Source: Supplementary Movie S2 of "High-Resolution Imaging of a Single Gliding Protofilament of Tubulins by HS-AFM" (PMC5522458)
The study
The authors use high-speed atomic force microscopy (HS-AFM) to film purified proteins in vitro: taxol-stabilised porcine brain microtubules on surfaces carrying kinesin motors, in a gliding assay. There are no cells.

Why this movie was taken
It examines the motor-bearing surface itself at high magnification. Mica carries a lipid bilayer (DOPC/DOPS/biotin-cap DOPE, 7:2:1 by weight) covered with two-dimensional streptavidin crystals, which the protocol fixes with glutaraldehyde. Biotinylated human kinesin (residues 1-465, His-tag and avi-tag; 200 nM in the protocol for this lipid system) is bound to the streptavidin. There is no fluorescent marker: the image is surface topography in false colour, with brighter presumably meaning higher (no colour scale is given). Single panel; scan area 150 × 150 nm, shown at 600 × 600 pixels (about 0.25 nm per pixel). Observation period 25 s over 93 frames, so about 0.27 s per frame if played evenly. No printed clock or scale bar. Whether ATP was present is not stated for this movie.

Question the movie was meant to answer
What does the kinesin-treated surface look like at this scale, and how does it behave over time?

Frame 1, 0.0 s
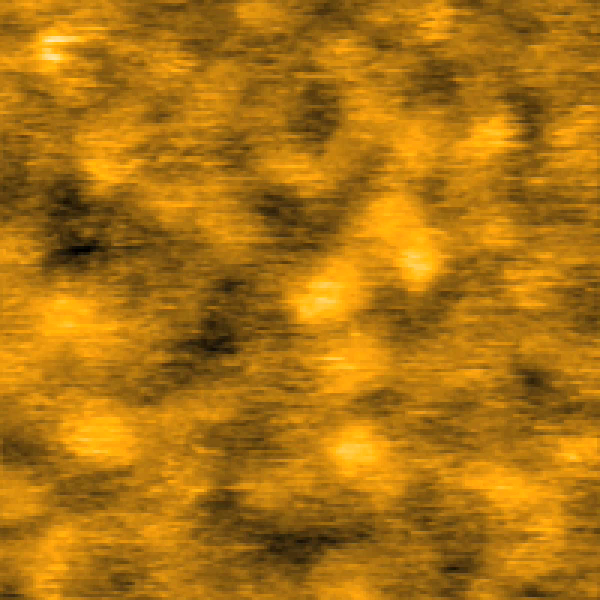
The system is a molecular carpet built to hold kinesin motors on a flat support. A lipid bilayer on mica carries biotin lipids that bind a two-dimensional streptavidin crystal, and streptavidin's remaining sites capture the biotin on each kinesin's avi-tag. Residues 1-465 keep the motor domain, neck linker and the first part of the coiled coil, so the motors are expected to be dimers tethered by their tails, with both heads free to reach a microtubule. In gliding assays such heads hydrolyse ATP and push microtubules along. Here no microtubule is in view, so the movie probes the motors' own layer: how densely they sit, and whether they stay put or fluctuate.

At the start the surface is crowded and uneven. Rounded protrusions, the clearest about 15-20 nm across, rise among lower patches, with no regular order. Streptavidin's lattice, whose repeat is known to be about 6 nm, is not resolved, which fits a covering of irregular, probably flexible protein. The protrusions are probably kinesin, but each is wider than a single head of roughly 5-7 nm; a dimer broadened by the tip and by its own motion, or several neighbouring motors, could produce that size. One frame cannot separate these, nor show what is mobile.

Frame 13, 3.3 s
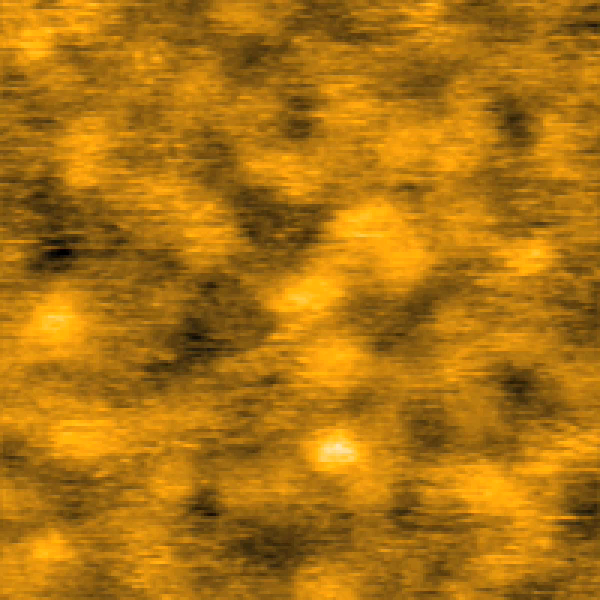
The kinesin layer is holding its place while a few of its members change height. The main protrusions and the low gaps between them keep the same arrangement for 3.3 s; all shift together by about 4-5 nm, which is drift of the scan rather than motors moving. Molecules on a freely fluid bilayer would have scattered far within this time, so the motors are probably fixed by biotin to the cross-linked streptavidin crystal.

Within that fixed pattern, the two-lobed protrusion near the centre loses its sharp peak over the first 1.4 s and becomes broader, while the lowest mound beneath it grows taller from about 2.4 s. A flat-edged knob some 35 nm up and to the right of the lobes exists in one frame only, at 3.0 s, and another to their right stands out at 3.3 s. Tethered heads or coiled coils changing position would do this, though the tip may push them. ATP-driven cycling is a less likely cause, because ADP release limits kinesin's cycle when no microtubule is bound [PMC4358365].

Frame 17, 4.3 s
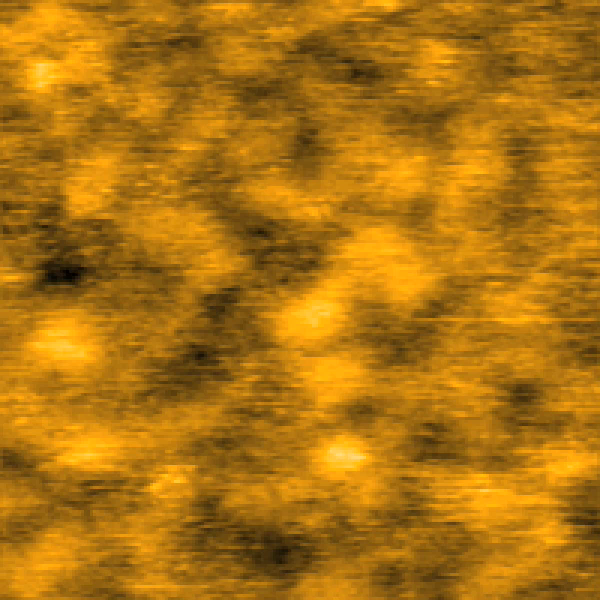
The anchored motors keep their neighbours, and what varies is apparent height. In the twin-lobed protrusion near the centre the upper lobe stands higher at 3.5 s, the lower at 3.8 s, the upper again at 4.1 s, and both are nearly level by 4.3 s. The lobes lie about 11-12 nm apart, so they could be the two heads of one flexible dimer or two adjacent motors. The exchange is hardly larger than the flicker between any two patches this far apart, so scan noise can explain it. Free swinging of a tethered head would in any case probably be far too fast to follow from frame to frame.

The small knob to the right drops to a faint patch within two frames, supporting the earlier reading that it was transient. A head probably bent down or aside: biotin leaves streptavidin very slowly, although a fast-scanning tip can break even this bond over minutes [PMC7496922]. The motors seem to crowd together late on, but the scan's upper and middle parts shift by about 5-7 nm while the lowest mound hardly moves, so this is uneven drift, not clustering.

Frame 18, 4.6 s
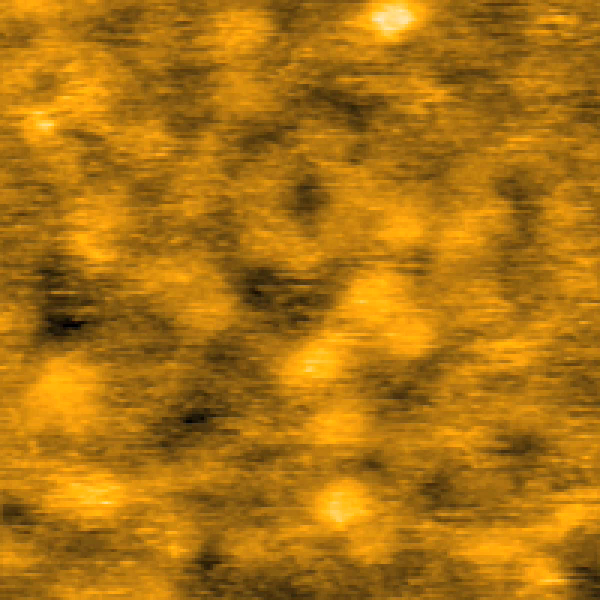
The kinesin layer keeps its arrangement while individual motors change height, so anchoring still holds. The tall protrusions and the gaps between them all move the same way by about 12-13 nm in one frame while keeping their spacing. Separate molecules would not travel as a block like this, so it is scan drift, faster than before. The very tall protrusion at the upper edge was outside the field until this shift, so it is not a newly bound motor.

With drift discounted, the protrusion at the left loses its sharp peak and becomes a broader, more even mound, while the twin lobes near the centre stay nearly level. A small raised patch at lower left, cut off along a flat upper edge at 4.3 s, is now only faint. That edge suggests protein moved between successive scan lines, probably within milliseconds, as a loosely tethered head could, though brief tip contact is also possible. Nothing here indicates ATP-driven stepping.

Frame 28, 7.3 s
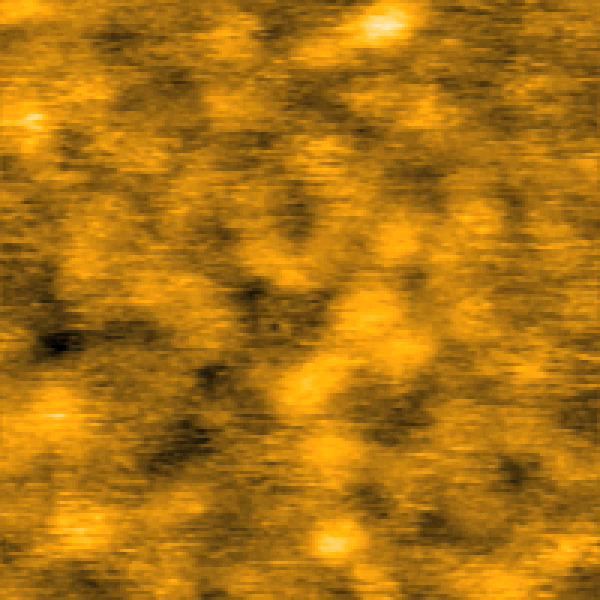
The kinesin layer stays anchored while a few motors keep changing height, now for over 7 s. The tall protrusion at the upper edge, the central twin lobes and the mounds below them keep their order. Between 4.6 and 5.2 s the spacing stretches: the lowest clear mound shifts about 8 nm, the upper one only about 2 nm, and little moves afterwards. Scan distortion easing as the drift slowed explains this, which supports the earlier view that the apparent crowding was not clustering.

The twin lobes vary slightly until 7.1 s, when the lower one rises clearly above the upper, the largest difference so far; by 7.3 s they are level again. A head lifted by its neighbour or briefly caught upright could do this, as could tip contact. A low patch about 30 nm to their right rises into a small knob at 5.4 s and is low again at 6.0 s. If this is the knob seen earlier, its return favours a tethered head bending over detachment. Neither change leaves a lasting displacement.

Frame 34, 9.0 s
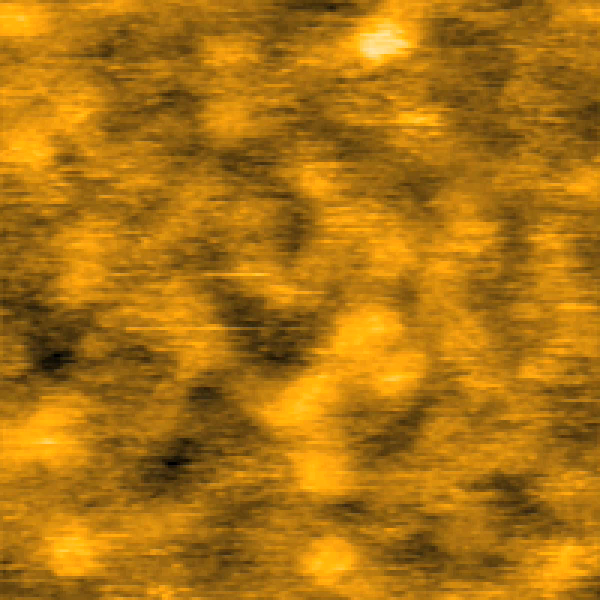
The kinesin layer stays anchored, but one place in it has changed abruptly: the low gap to the left of the twin lobes deepens between 8.4 and 8.7 s, in a patch about 8 by 13 nm beside the lobes, and is still deep at 9.0 s. This is roughly the footprint of a head or two, so a tethered segment that had rested over the gap may now lie elsewhere; two frames cannot show that it lasts. The lower-left gap shows no comparable step.

Over the 1.7 s the tall upper protrusion, central twin lobes and lowest mound all shift together by about 4-5 nm with nearly constant spacing, so this is slow, even drift. No protrusion clearly leaves or joins, consistent with durable biotin-streptavidin attachment. The twin lobes look largely merged until a shallow cleft shows at 9.0 s, a change too small to separate from scan flicker. Thin single-line streaks at 9.0 s, some over 30 nm long, are longer than one head, so they probably reflect brief tip disturbance or loose protein rather than a motor's stroke.

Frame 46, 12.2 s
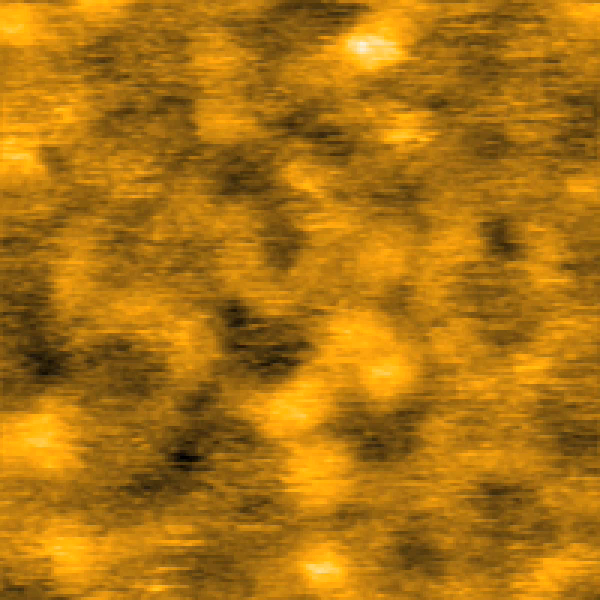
The kinesin layer remains anchored, and some of its height pattern now lasts for seconds. The tall upper protrusion, twin lobes and lowest mound keep their order while all shift about 3 nm, mostly slow drift. No motor clearly arrives or leaves.

The low gap beside the twin lobes stays open from 9.0 to 12.2 s, so its deepening was more than a brief dip. A tethered head or coiled coil may have settled elsewhere, lightly held by a neighbour or the surface; a patch that has lost some of its covering protein is also possible. Other changes do not last. A smaller gap to the lobes' upper right is deep around 11 s, shallower at 11.7 s and deep again at 12.2 s, as it had been near 3 s. The lower-left gap looks shallower at 10.6 s and then returns, and the lower twin lobe stands higher at 10.3 s and again at 12.2 s. These are reversible and close to the general flicker of the scan, so they need no rearrangement of the motors.

The 9.0 s streaks do not recur in place, supporting brief tip disturbance or loose protein.

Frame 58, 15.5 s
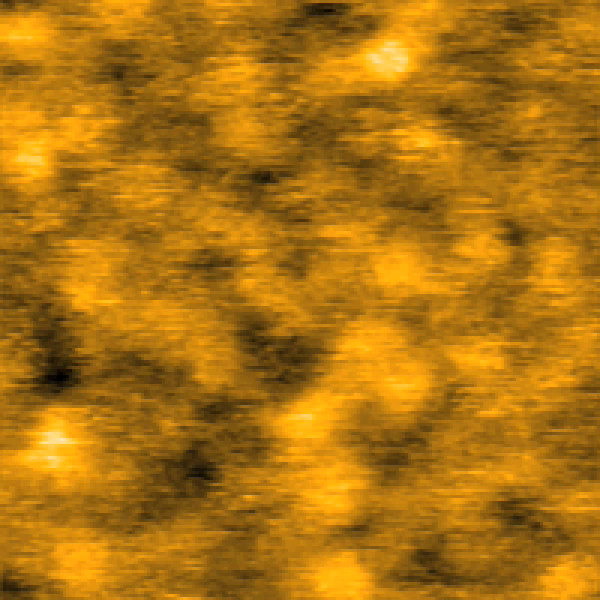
The kinesin layer stays anchored, and its height pattern now shows two time scales. The tall upper protrusion, twin lobes and lowest mound all shift the same way by about 5 nm with their spacing kept, so this is drift.

The low gap beside the twin lobes stays open throughout, now more than 6 s after it deepened. This favours a stable rearrangement or a patch with little protein over a head that swings freely across it. Elsewhere a small mound about 9 nm wide rises some 30 nm above this gap at 12.5 s, stands for about 2 s, sinks at 14.7-14.9 s and is partly raised again at 15.2-15.5 s. That is the size of about one head, so a tethered head probably sticks upright there for seconds and then lies down; binding from solution cannot be ruled out, but a return to the same place favours a tether.

The gap to the lobes' upper right is shallower from about 13.9 s, while the mound at its edge has not changed. The twin lobes are nearly level, and the left-hand protrusion shows sharp, streaked peaks at 14.7 and 15.2-15.5 s, which tip contact could also produce. Nothing shows ATP-driven stepping.

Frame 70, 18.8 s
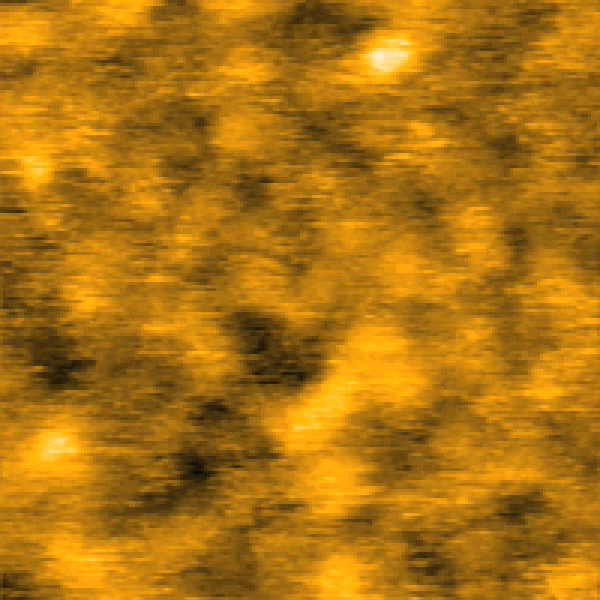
The kinesin layer is still anchored, and because drift has almost stopped (the main protrusions move by no more than about 1-2 nm), the remaining changes belong to the proteins or to their contact with the tip. No motor clearly arrives or leaves.

The main change is between neighbours and comes suddenly. The mound just below and left of the twin lobes is separated from them by a lower saddle up to 18.5 s; at 18.8 s the saddle fills and the three form an almost continuous slanting ridge. A head or coiled coil has probably leaned into the space between, while the bases stay put; one frame cannot show whether this lasts. Earlier, the lowest mound stands taller at 15.8-16.3 s and then sinks back, as it had done near 3 s.

The low gap beside the lobes remains open, now nearly 10 s after deepening, though slightly shallower than before. This still favours a stable rearrangement or a protein-poor patch. The left-hand protrusion loses its sharp peak by about 16 s and regains it at 18.8 s, and the lower-left gap shallows around 18 s before deepening again, both reversible fluctuations.

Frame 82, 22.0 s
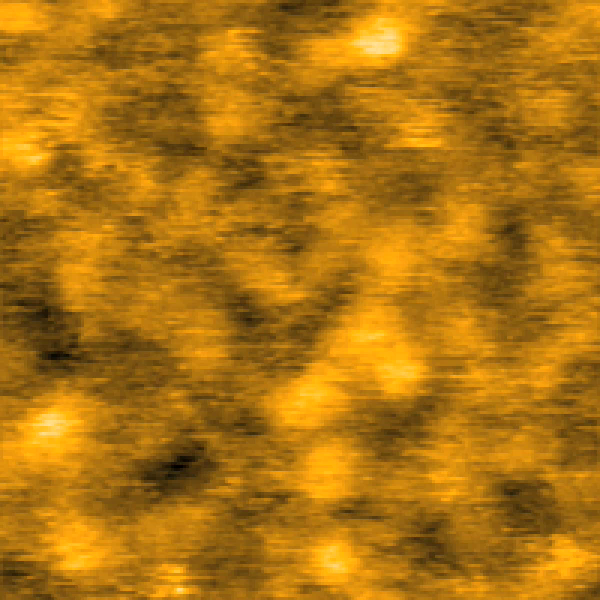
The kinesin layer stays anchored, but part of it changes abruptly near the end of this interval. At 21.7 s a narrow low notch, which until then lay between the gap beside the twin lobes and the lower-left gap, fills within one frame over roughly 12 by 16 nm, and at 22.0 s the near corner of the gap beside the lobes rises too. Protein has come to cover ground that had been low throughout. A neighbouring head or coiled coil that leans over and sticks would do this, as would a newly settled molecule or one pushed by the tip; two frames cannot show that it lasts.

The ridge joining the lobes to the mound below and left of them has proved short-lived: it is still there at 19.0 s and gone at 19.3 s, and no clear bridge follows. The contact therefore held for about half a second while the bases kept their spacing. The twin lobes merge into one tall oval at 19.8 s, and from 20.4 s the lower one stays taller. A flat-edged knob about 45 nm to their upper right appears at 19.0 s only, as a head flipping up briefly might.

All main protrusions shift together by about 5 nm, which is drift. The small peak at the lower edge probably came into view this way, so it need not be a newly bound motor.

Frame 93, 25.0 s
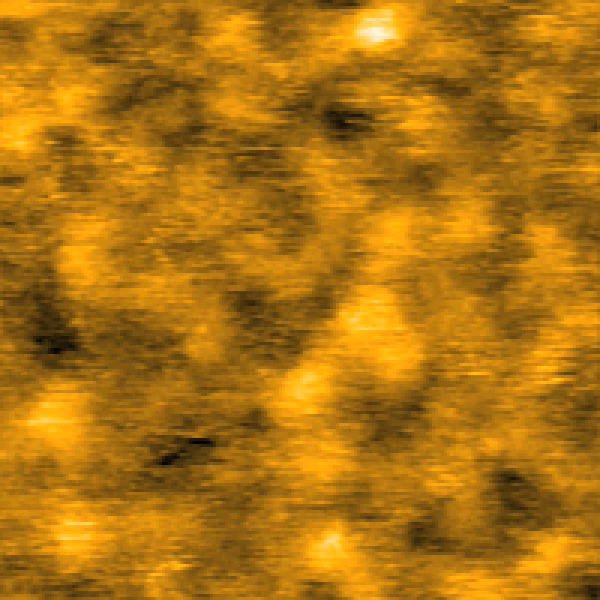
The kinesin layer ends the movie with its motors anchored in the same order but with one local rearrangement in place. The notch that filled at 21.7 s stays filled to 25.0 s, and the near corner of the gap beside the twin lobes, raised at 22.0 s, also stays shallower, while the rest of that gap remains low. So protein moved over this ground and remained there for about 3 s. A head or coiled coil that leaned over and stuck fits best, since no neighbouring protrusion disappears; a newly bound molecule or a tip-driven shift cannot be excluded.

Other changes are brief. The lower twin lobe keeps its extra height until about 23 s, the pair looks merged around 23.4-23.9 s, and the upper one leads at 25.0 s. A knob below the tall upper protrusion stands out at 23.1 s and returns as a streak at 23.6 s, and a mound to the left of it, about 45 nm away, swells in one frame, at 24.2 s. Loosely tethered heads might do this, though tip contact could contribute. A pit about 10 nm wide beside the knob shows at 24.2 and 24.7 s and is deepest at 25.0 s.

The main protrusions shift together by about 3 nm, mostly drift. Nothing shows ATP-driven stepping.

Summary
The surface is built to anchor kinesin. A lipid bilayer on mica carries a cross-linked streptavidin crystal, whose spare sites capture biotinylated motors by their tails, leaving the heads free for microtubules. None is present here. Over 25 s the layer kept its arrangement: once drift is removed, the central twin lobes, the mounds around them, the main gaps and even the fine relief match from beginning to end. Shared movement, about 20 nm between 4.1 and 4.9 s, was scan drift, which also brought the tallest protrusion into view. No main protrusion arrived or left.

Most frame-to-frame flicker is about a quarter as large as the fixed relief and equally strong on mounds and in gaps, so much of it may be scan noise, including the small exchanges between the twin lobes at 3.5-4.3 s. A few changes stand out. The gap beside the lobes deepened in one frame at 8.7 s, stayed deep for about 13 s and partly refilled at 22.0 s. A neighbouring notch filled at 21.7 s and stayed filled to the end. A small mound stood for about 2 s from 12.5 s, and a ridge joined the lobes to the next mound only at 18.8-19.0 s. Tethered protein that leans, sticks and lets go probably explains these, though tip contact remains possible.

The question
The movie answers partly. The kinesin-treated surface, which the movie's legend calls saturated, is a crowded, irregular layer of protrusions, the clearest about 13-15 nm wide at half height, with low gaps between them and no resolved streptavidin lattice. Comparing 0.0, 4.6, 9.0, 18.8 and 25.0 s shows that its arrangement is stable once drift is discounted, which fits firm anchoring. The frames at 8.4-8.7 s and 21.5-22.0 s best show lasting local change, and those at 18.5-19.3 s best show brief change. The movie cannot establish that each protrusion is kinesin, separate heads from neighbouring dimers, or give heights in nanometres. With ATP unstated and no microtubule, it says nothing about stepping or motor activity.

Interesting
First, the ground beside the twin lobes switched twice: it opened at 8.7 s, and part of it, with the notch next to it, filled at 21.7-22.0 s. Each switch took one or two frames and lasted seconds, covering about 10-16 nm, or one or two heads. Heads or coiled coils may stick to neighbours between moves. I am confident of the changes, much less of their cause. Varying tip force and frame rate, or using shorter stalks, would test it.

Second, two deep gaps, to the left of the twin lobes and mounds, remain recognisable from 0.0 to 25.0 s. On a saturated surface they could be places where motors lie flat, crystal defects or streptavidin without kinesin. Persistence is certain, identity is not. Imaging the same area before and after adding kinesin would distinguish these.

Third, protrusions in the central row lie roughly 18-25 nm apart, similar to a microtubule's known width of 25 nm. If each is at least one motor, a passing filament could meet several at once, sharing load or interfering. Confidence is low. Titrating kinesin, counting protrusions and measuring gliding on the same surfaces would test it.

